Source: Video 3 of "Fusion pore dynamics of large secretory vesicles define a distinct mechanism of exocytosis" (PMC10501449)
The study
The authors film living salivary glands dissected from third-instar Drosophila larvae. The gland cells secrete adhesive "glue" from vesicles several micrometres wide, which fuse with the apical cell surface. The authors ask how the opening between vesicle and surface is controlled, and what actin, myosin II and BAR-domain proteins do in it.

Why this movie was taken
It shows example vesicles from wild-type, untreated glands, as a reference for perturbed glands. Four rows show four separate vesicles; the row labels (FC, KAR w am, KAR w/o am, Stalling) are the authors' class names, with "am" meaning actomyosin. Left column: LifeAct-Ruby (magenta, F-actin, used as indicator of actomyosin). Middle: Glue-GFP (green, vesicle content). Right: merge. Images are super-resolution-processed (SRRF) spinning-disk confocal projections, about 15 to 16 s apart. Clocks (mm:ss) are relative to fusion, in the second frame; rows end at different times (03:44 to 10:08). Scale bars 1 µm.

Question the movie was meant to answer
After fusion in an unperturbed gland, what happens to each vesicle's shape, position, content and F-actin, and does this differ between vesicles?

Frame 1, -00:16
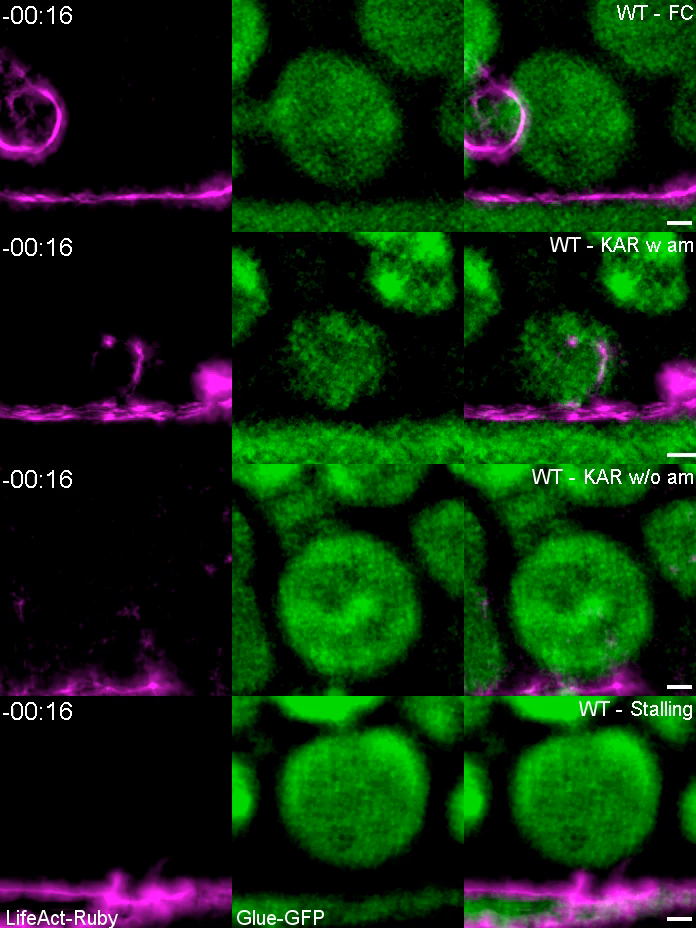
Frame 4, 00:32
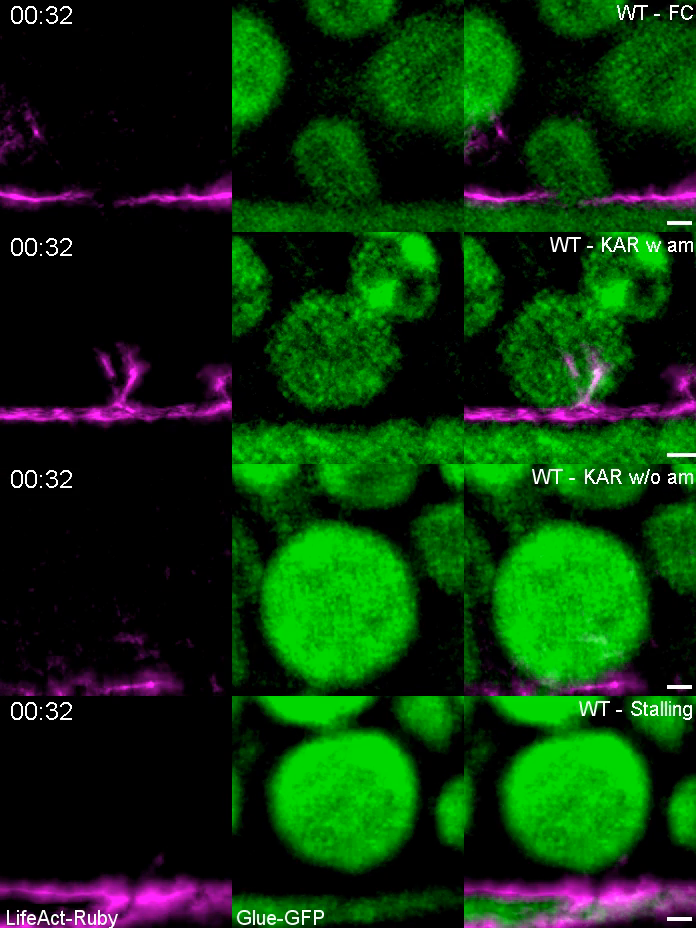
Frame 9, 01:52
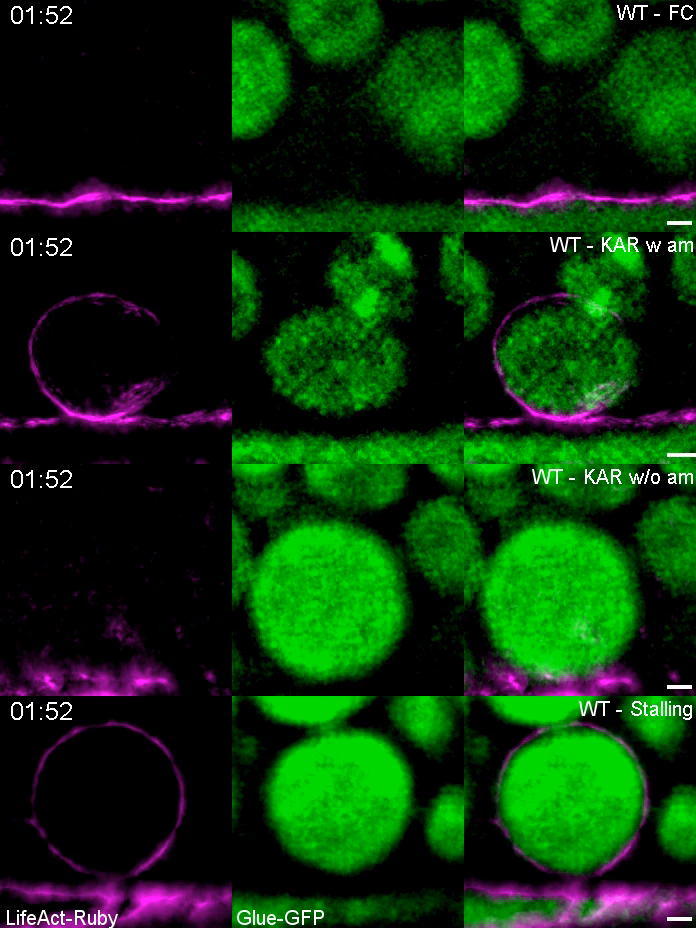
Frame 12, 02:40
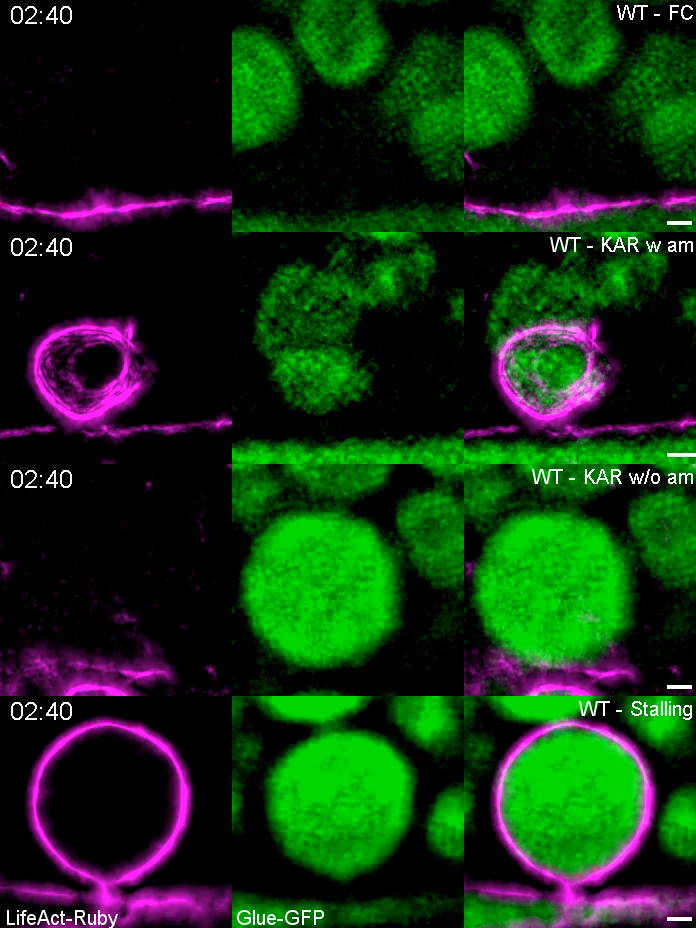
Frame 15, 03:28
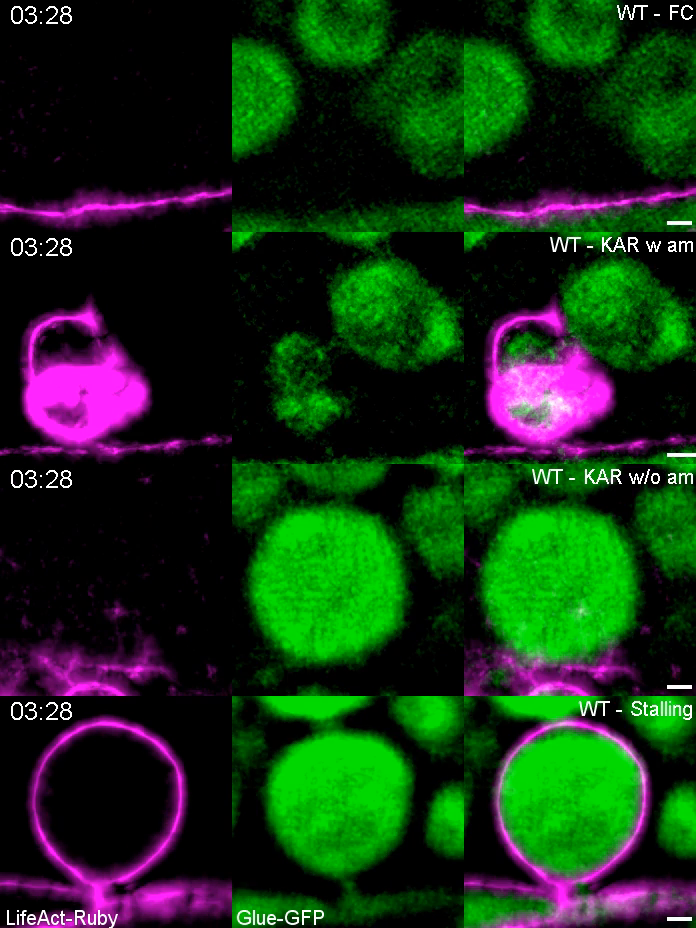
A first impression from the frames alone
A wild-type vesicle loses most of its glue before a visible actin coat, and actin arrives only on the remnant. Seen: LifeAct-Ruby shows gaps in the cortex beneath the vesicle at 00:00-00:16. The glue body shrinks and tapers toward the lumen by 00:32 with no LifeAct shell. Patches appear from 00:48, and a low actin bulge caps the remnant at 01:20-01:36. Established: the usual model has an actomyosin coat squeezing out the viscous cargo. Inference: with a wide pore, membrane tension or internal pressure may drive early outflow, while actomyosin only finishes the collapse or restores the cortex. A coat below detection, or one outside the projected slices, is the main alternative.

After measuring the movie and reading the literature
Wide-pore vesicle empties before its actin coat forms
In one vesicle of an untreated fly salivary gland, whose opening kept widening, roughly three quarters or more of the contents left before any actin coat was visible; this is real, but it is how the source paper defines its "full collapse" class.

What drives the glue out was not tested here, and published drug experiments partly oppose an early phase free of actin and myosin. The order of events, however, is real.

Glue vesicles of the fly salivary gland normally hold their volume after fusion, gain an actomyosin coat and are squeezed empty. In 1 of 1 wild-type full-collapse vesicle with both labels the glue goes first. At 32 s only 14-17% of its modelled volume, or 23-24% of its integrated signal, is left, while under 1% of rim pixels show LifeAct. A few puncta at 32 s may be the first actin. A thin arch covers the remnant at 48 s, a cap at 80 s and a flat bump at 96 s. The cortical gap widens from 0.56 to about 1.7 micrometres and closes at 96 s, later than the reader wrote.

Lumen and neighbour glue stay steady and a neighbour's coat is bright in the same panel, so bleaching and a blind actin channel are unlikely. In Video 1 a coat covers 33% and 99% of the rim of a still large crumpling vesicle at 32 and 48 s, though that row is not SRRF. The order repeats in Video 2 under CK666, making 2 of 2 events with actin and glue. In 2 of 2 myosin events, judged by eye, myosin gathers after flattening.

None of this is new. The authors define full collapse as release before actin is seen, cite this movie for it, print this vesicle in Fig. S2A, give 6% of wild-type events and conclude that exocytosis and myosin recruitment can be uncoupled.

The force is inference. Full collapse persists under a ROCK inhibitor in MIM and SNX1 knock-downs. But in wild-type glands the same drug stalls 70% of events and leaves very little full collapse, strong Arp2/3 inhibition stalls vesicles even without MIM, and latrunculin blocks collapse. Cortical actin, perhaps with myosin, probably helps open the pore; an unstabilised pore then empties without a coat. Actin-supplied tension was already proposed in chromaffin cells, where LifeAct rose after 57% of the cargo signal was lost. No tension, pressure or membrane marker was measured here, and a reviewer made the authors soften "integration". Whether late actomyosin expels the last few per cent or only tidies the surface is unsettled.

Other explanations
1. A functional coat below detection or outside the projected slices (about 4%). For: thresholded SRRF display, puncta at 00:32, no z-stack. Against: a neighbour's coat is bright in the same panel; crumpling coats are plain by 00:48; 2 of 2 myosin events agree.
2. Drift out of plane instead of emptying (about 3%). For: neighbours shift between frames. Against: neck open to the lumen, taper, cortex gap that opens and closes, residual actin bump at the site.
3. Bleaching or display scaling (<1%). Against: lumen and neighbour glue steady.
4. Crumpling in which emptying simply outruns a normal coat (about 4%, partly naming). For: the arch appears at 00:48, close to the ~50 s coat onset given for Video 1, so the coat is not late. Against: the vesicle never holds its volume and the gap keeps widening to 1.7 µm.

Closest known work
Nearest: PMC10501449 (opened; the source): same vesicle, same order, same conclusion of uncoupling. Left as new: nothing in the observation; only the untested idea that tension or pressure supplies the force in this gland.
PMC5013665 (opened): chromaffin cells; in 15 of 37 shrinking fusions LifeAct rose, and it began only after cargo signal had fallen 57 ± 5%; F-actin-supplied membrane tension proposed to merge the vesicle and expel its contents. Same order and proposed force; different cell and about 300 nm vesicles. This takes away most of the novelty of the force idea too.
PMC4686765 (opened): same gland; cortical actin clears and the pore forms before actin recruitment, but cargo release depends on actin.
PMC3900996 (opened): artificial cell; tension proposed to choose between full and partial release.
PMC10038153 (opened): same gland, Swip-1; cortical clearance then coat; no coat-free emptying in the passages read.

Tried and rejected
The first script failed on an import. The first masks merged with a neighbour at -00:16; a cropped, four-threshold version replaced them and the order of events did not depend on threshold. Spill-over from the neighbour's coat was reduced by excluding the left margin. Bleaching and focus were tested with lumen and neighbour glue and rejected. Video 1 glue areas at 00:00-00:16 were unusable; Video 2's first masks include a small piece of a neighbour. The claim "80-85% lost" was narrowed, because integrated signal gives 76-77%. Not done: 3D or raw-intensity check (data absent), and measurement in Videos 6 and 10 (no glue label). Videos 4, 5, 7, 8 and 9 were not opened.

